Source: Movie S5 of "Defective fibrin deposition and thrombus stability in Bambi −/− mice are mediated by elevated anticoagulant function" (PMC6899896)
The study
The authors injure the wall of cremaster muscle arterioles in living, anaesthetised mice with a pulsed laser, film thrombus formation, and ask how BAMBI, a transmembrane protein of endothelial cells and platelets, affects it.

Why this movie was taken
It tests two endothelial anticoagulant proteins, thrombomodulin (TM, promotes protein C activation) and TFPI (inhibits tissue factor-factor VIIa and factor Xa), using blocking antibodies. All four panels are Bambi-/- (constitutive knockout) mice: control goat IgG (top left), anti-TM (top right), anti-TFPI (bottom left), both antibodies (bottom right). Intravital brightfield plus fluorescence: platelets green (DyLight 488 anti-GPIbβ antibody), fibrin(ogen) red (Alexa 647 fibrinogen); overlap appears yellow. Red panel borders and lettering are not signal. Each panel has its own clock (hh:mm:ss.000), running from 0 to about 3 min 20-24 s; the time of the laser pulse on this clock is not stated. Scale bar 10 µm.

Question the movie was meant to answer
In Bambi-/- mice, how do platelet and fibrin(ogen) signals at the injury site change over time, and do they differ between the four antibody treatments?

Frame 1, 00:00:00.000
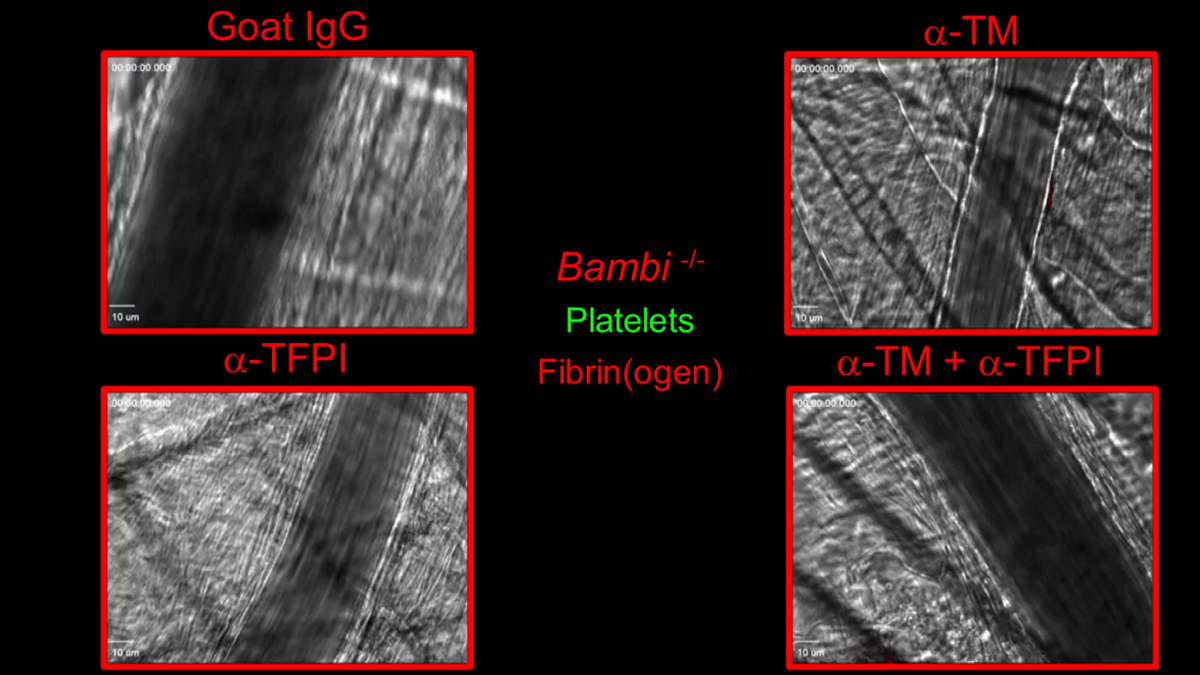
Each panel shows one arteriole in the cremaster muscle of a Bambi-/- mouse, where a thin endothelium backed by smooth muscle separates flowing blood from tissue factor in the wall. The lumens look dark because packed red cells absorb light, and their lengthwise streaking fits fast flow. Intact endothelium normally keeps platelets and coagulation quiet. TFPI restrains the start of clotting at tissue factor-factor VIIa and factor Xa, while thrombomodulin captures thrombin and turns it toward activating protein C, which slows further thrombin generation. Laser injury should tip this balance: thrombin would activate platelets and convert fibrinogen to fibrin. Blocking either protein, or both, asks how far each one limits clotting when BAMBI is absent.

At clock zero the vessels are open and essentially at baseline, with no platelet accumulation in any of them. The labelled fibrinogen is presumably circulating too dilutely to stand out. The exception is a small fibrin(ogen) streak along one wall of the anti-TM arteriole, which could be early deposition, residue from an earlier injury, or tracer leaked into the wall; the pulse time is unknown, so I can't choose. The arterioles also differ in calibre, and so probably in shear, which will complicate comparing single vessels.

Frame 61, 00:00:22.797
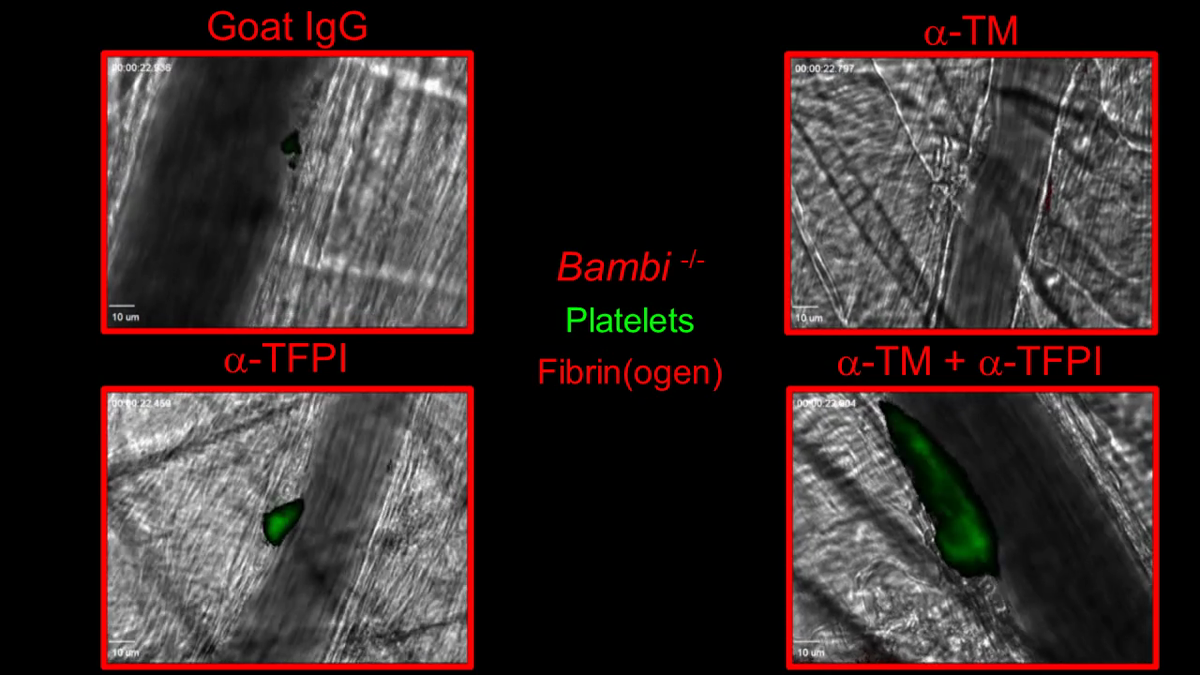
Platelets are now accumulating at the laser injuries, each on its own schedule. In the doubly blocked arteriole they appear between about 14 and 18 s, then spread within roughly 4 s from a ragged patch into a dense mass some 80 µm long. One end stays near the disrupted wall while the other extends along the lumen, probably downstream. The anti-TFPI vessel holds a compact aggregate at its wall and the IgG vessel only a faint cluster, both visible only after about 18 s. In the anti-TM vessel the wall is freshly disrupted but has no detectable platelets, so its injury is probably very recent.

Exposed matrix and early thrombin probably drive this recruitment. The double-block mass may reflect unrestrained thrombin, but its head start and possibly a harsher injury also count. No new fibrin(ogen) signal is visible yet. The earlier anti-TM streak is unchanged and lies opposite the injury, so it predates this thrombus.

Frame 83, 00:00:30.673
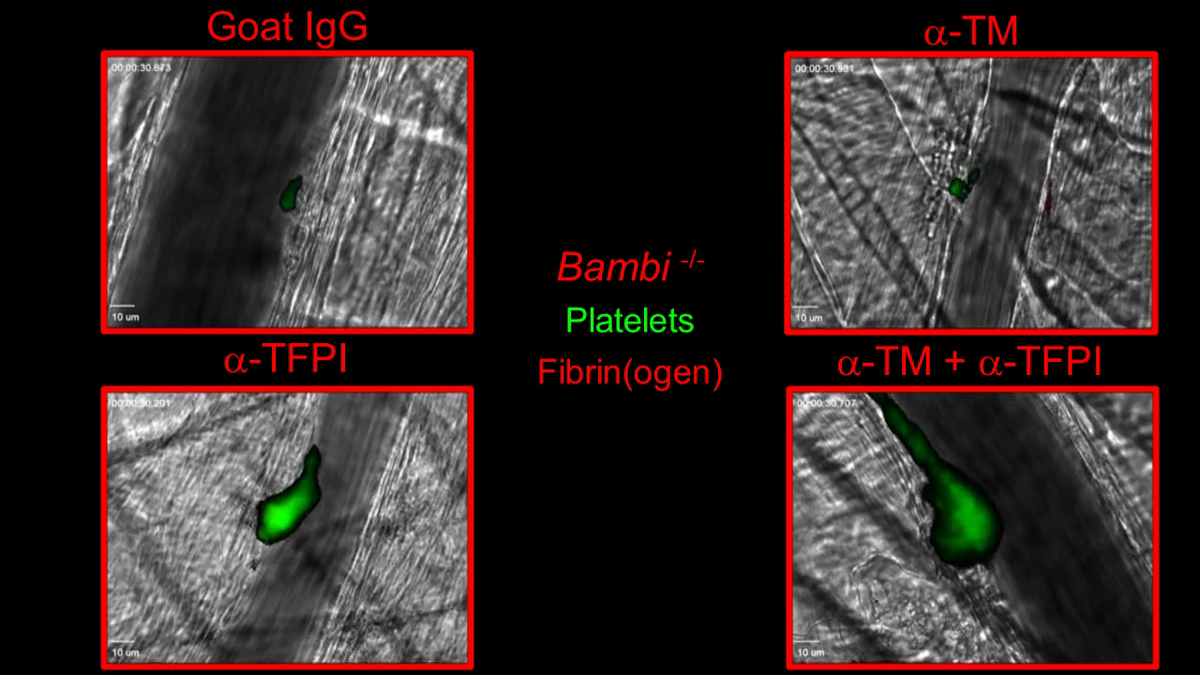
Platelets are binding faster than they become anchored, so two of the thrombi shed. In the IgG arteriole the faint cluster is joined by a second one further along the wall, and within about 4 s they merge into an aggregate some 50 µm long. It vanishes by about 28 s, then restarts as a small cluster at the same wall site. The wall stays in focus, so the aggregate most likely embolised. The doubly blocked thrombus loses much of its broad extension at about 24-25 s, so the mass I called dense was partly loosely held; its wall-side head then rounds up and brightens, and a thinner tail regrows, probably downstream.

The anti-TFPI aggregate grows without visible loss, brightening and trailing a tail along the lumen. The anti-TM injury gains its first platelets at about 25 s, roughly 3 s after its wall became visibly disrupted.

Early platelet bonds are known to be reversible under shear until activation, packing and fibrin strengthen them. No new fibrin(ogen) is visible at any injury, so platelets lead here. One shedding event in the wide IgG vessel cannot yet be credited to intact TM and TFPI.

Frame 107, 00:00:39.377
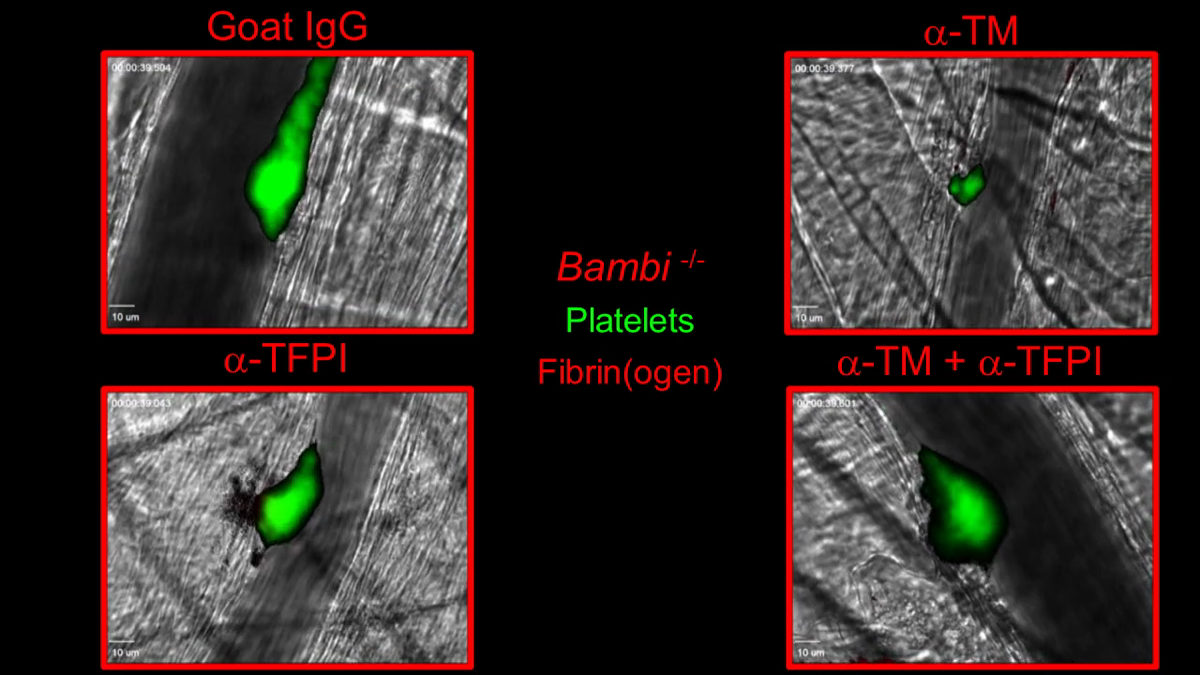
The IgG thrombus rebuilds where it had shed and, for now, stays on the wall. From about 32 s platelets form, within 8 s, a bright head roughly 25 µm across and a tail that runs along the wall out of view. Activated platelets are probably recruiting others through ADP and thromboxane, while thrombin strengthens their bonds. Intact TM and TFPI therefore did not prevent a large platelet response here.

The anti-TFPI injury shows the first new fibrin(ogen) signal: a faint, branching fringe appears in the wall and tissue beside the thrombus at about 34 s and spreads while platelet gain slows. It looks dark, probably because it is near the display threshold. Unrestrained tissue factor could be making fibrin there, but fibrinogen leaking through the injured wall would look similar.

The doubly blocked thrombus loses its tail after about 37 s, probably by shedding, but keeps its broad head. The anti-TM platelets form two lobes and lose the luminal one at about 35 s. The wall-side lobe then grows to roughly 110 µm², small beside the others but not static.

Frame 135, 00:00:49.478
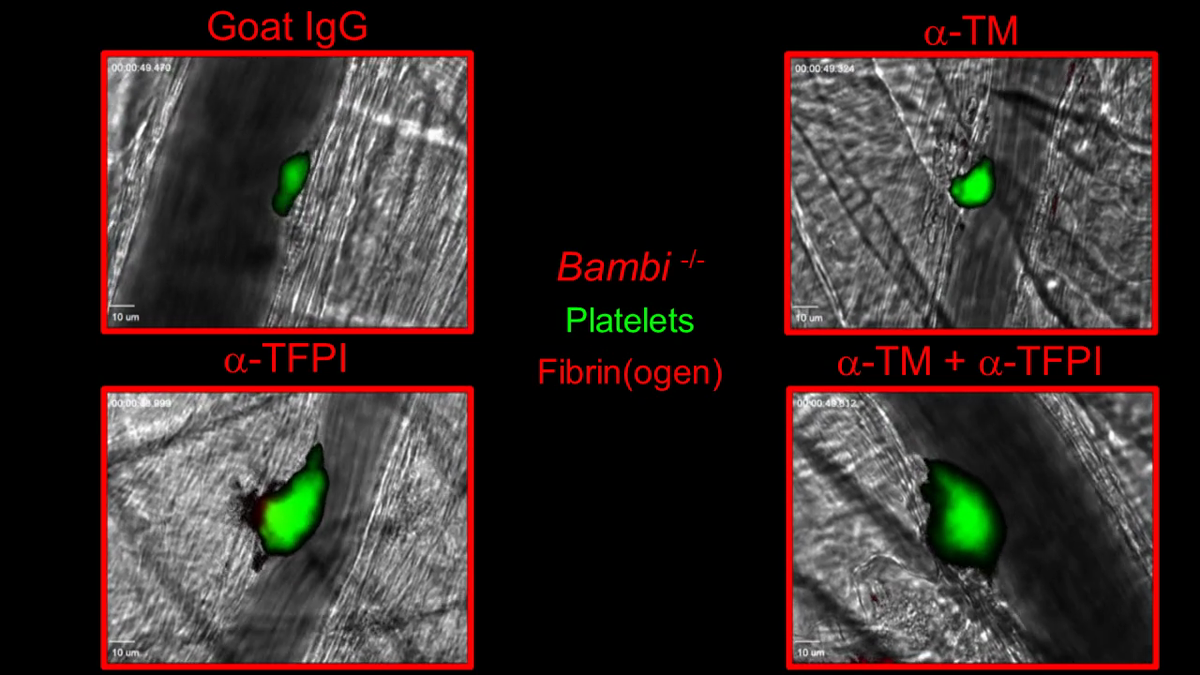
The IgG thrombus fails at its attachment to the wall. At about 41.7 s its head has slid some 10 µm along the vessel, off the injury and toward its tail, while the tissue stays still; by about 42.8 s head and tail are entirely gone, which fits embolisation and makes the tail side probably downstream. Losing everything suggests the platelets held each other better than they held the wall, where no fibrin(ogen) is visible. The site stays thrombogenic: after at least a second bare, it gathers platelets again by about 45-46 s, and they form a cluster some 20 µm long.

The anti-TFPI thrombus keeps its platelets as fibrin(ogen) brightens at its wall-facing edge and begins to overlap them. This placement fits thrombin made by tissue factor in the wall, and fibrin there could be anchoring the platelets, though leaked or platelet-bound fibrinogen remains possible.

The double-block thrombus holds its broad head without clear fibrin(ogen) in it, so visible fibrin is not essential for retention. The anti-TM platelet area nearly doubles without visible loss, but remains the smaller of the retained bodies.

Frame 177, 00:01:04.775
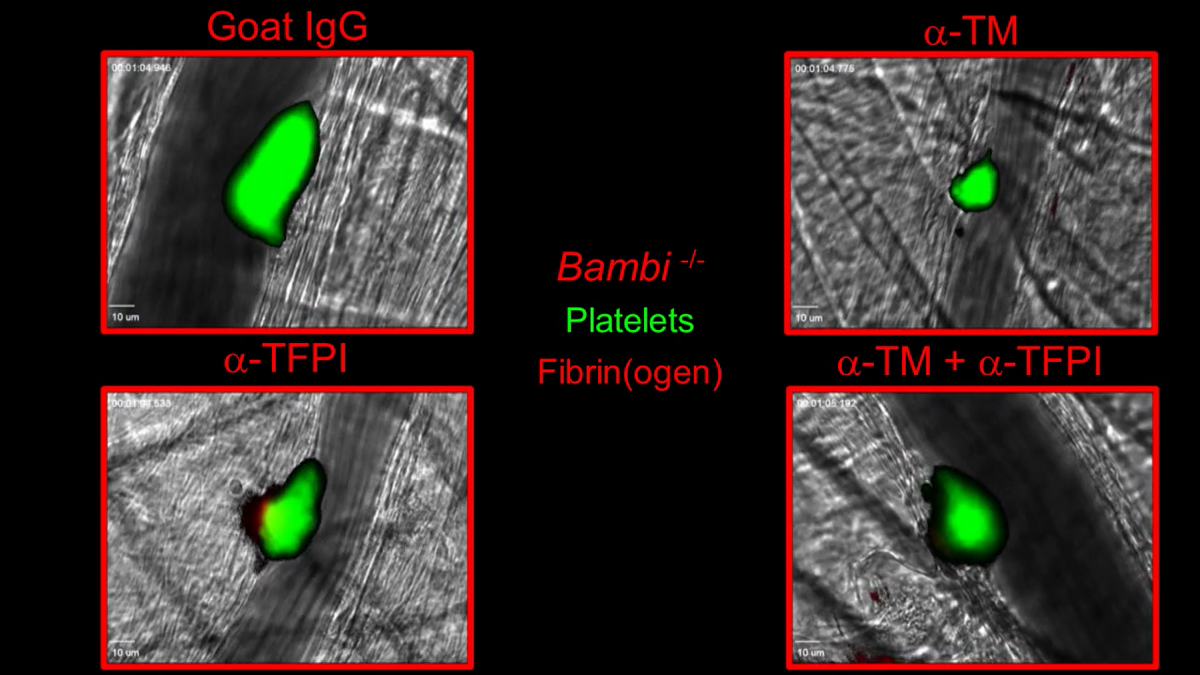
The IgG injury, bare 20 s earlier, now carries the largest thrombus of the four, so intact TM and TFPI do not prevent massive platelet recruitment in this Bambi-/- vessel. Platelets add steadily, lengthening the cluster from about 25 to nearly 60 µm and pushing it well into the lumen. Only tiny fragments pass beyond its tip, so any shedding is minor. Its signal saturates, so I can't judge packing. ADP, thromboxane and thrombin probably keep recruitment ahead of loss, but without visible fibrin(ogen) its anchorage remains uncertain.

The anti-TFPI thrombus changes its composition instead: platelet area holds nearly level and its tip shortens, while the fibrin(ogen) signal more than doubles and overlaps more of the wall-facing side. Continued strengthening at that one edge favours local fibrin formation over a single early leak, though ongoing leakage isn't excluded.

The doubly blocked thrombus loses its tapered end and rounds up, through contraction or minor shedding; from about 62 s a trace of fibrin(ogen) may be appearing at its wall-side edge. Anti-TM platelets gain about a quarter in area, slowly and without visible fibrin(ogen).

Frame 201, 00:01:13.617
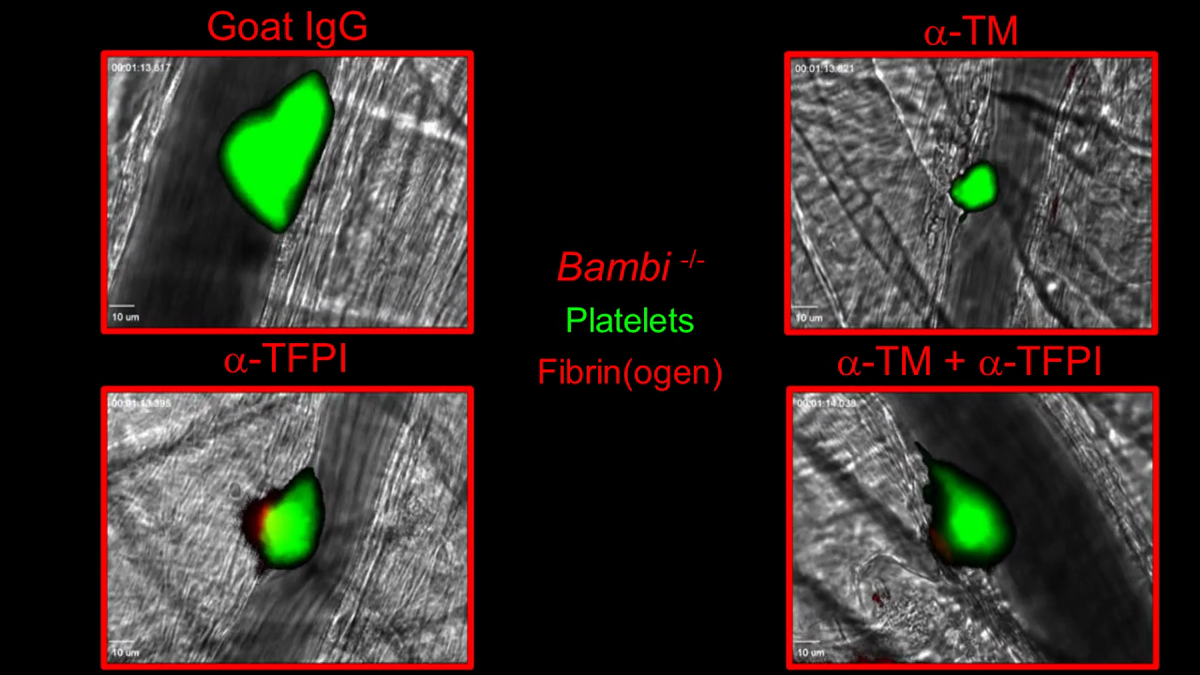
The IgG thrombus keeps recruiting platelets but seems to be yielding to flow. It lengthens from about 55 to just over 60 µm and gains a bulging shoulder in the lumen, while both ends and the bulge shift the same way along the wall, probably downstream. Uneven addition and loss could look similar, but drag on a deformable, poorly anchored mass fits better with its earlier failures and the continued lack of visible fibrin(ogen).

The doubly blocked thrombus now has a faint but clearer fibrin(ogen) patch at its wall-side edge, strengthening the earlier suspicion. It regains a thin platelet extension along the wall, so recruitment continues. Fibrin(ogen) on the wall side of both TFPI-blocked thrombi, and not in the other two vessels, fits TFPI as the main brake on tissue factor here, though one vessel each cannot establish that.

The anti-TFPI thrombus sends out a thin strand at about 67 s and loses it within roughly 2 s, while its fibrin(ogen)-bordered body stays put. Anti-TM platelets remain few, without new fibrin(ogen).

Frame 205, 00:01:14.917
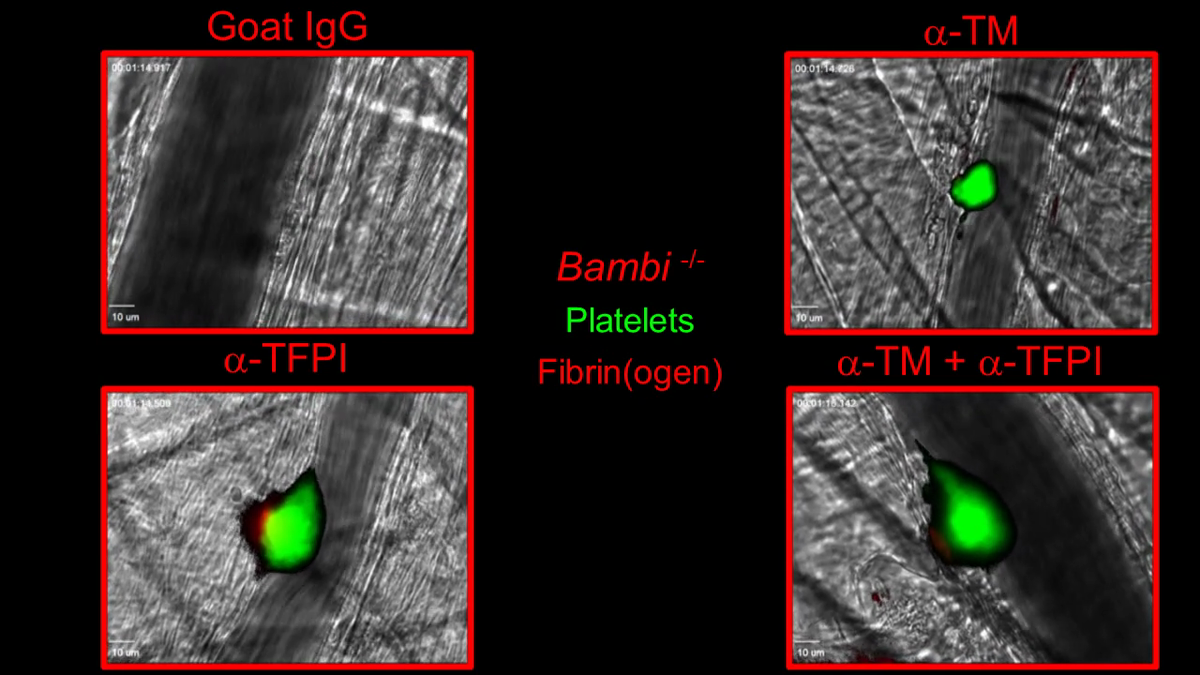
The IgG thrombus embolises as a whole, its third loss and its largest. A platelet mass just over 60 µm long is gone within 1.3 s, leaving the lumen open and the roughened wall bare of detectable platelets while staying in focus. The shift along the wall in the preceding seconds now reads as the attachment giving way. Growth into the lumen probably raised drag faster than the wall bonds strengthened. Clean detachment, with no visible platelet remnant or fibrin(ogen), again suggests that the platelets held each other better than they held the wall.

The other three thrombi do not visibly change, and both TFPI-blocked ones keep their fibrin(ogen) on the wall side. That contrast fits fibrin acting as an anchor when TFPI is blocked. However, the anti-TM platelets also stay put without visible new fibrin(ogen), so small size and low drag may be enough, and the wider IgG vessel may differ in shear.

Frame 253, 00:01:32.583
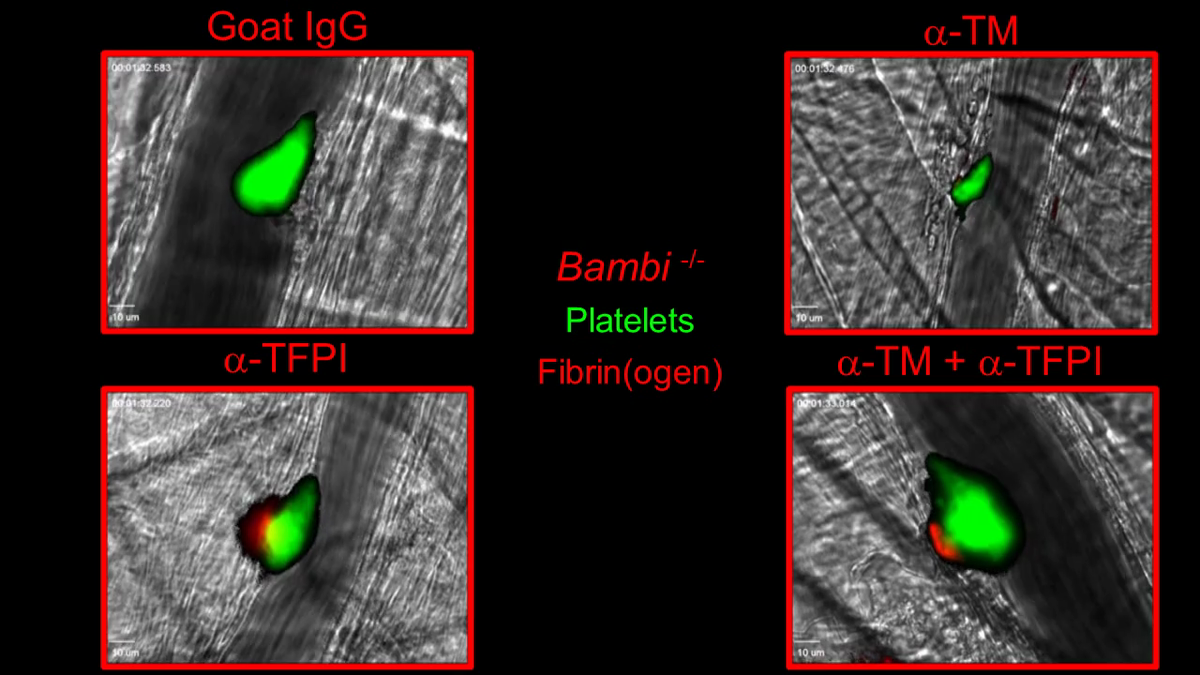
The IgG injury is still thrombogenic and starts a fourth thrombus after losing the third. One small platelet cluster appears on the wall by about 77 s, a second by about 78 s, and they join within a second or so. The combined mass approaches 50 µm by 92 s, its broad head bulging into the lumen. Exposed matrix and local thrombin probably persist, but no fibrin(ogen) is visible, so it may be as poorly anchored as its predecessors.

The doubly blocked thrombus grows by about a third as it keeps recruiting platelets. Its wall-side fibrin(ogen) signal more than triples between two captures at about 87.4 and 88.6 s, and a faint spot in nearby tissue vanishes at the same moment while platelet signal does not jump. That is too abrupt for polymerisation and probably reflects a change in focus or detection; the slower brightening afterwards is better evidence of deposition. The anti-TFPI thrombus sheds on its lumen side at about 91 s as its fibrin(ogen) zone brightens and widens into the wall, so the two signals continue to diverge.

The anti-TM thrombus loses most of its luminal half in one capture at about 88 s and a further tip at about 91 s, which fits shedding more than compaction. The narrow strip left carries the first hint of fibrin(ogen) on its wall side.

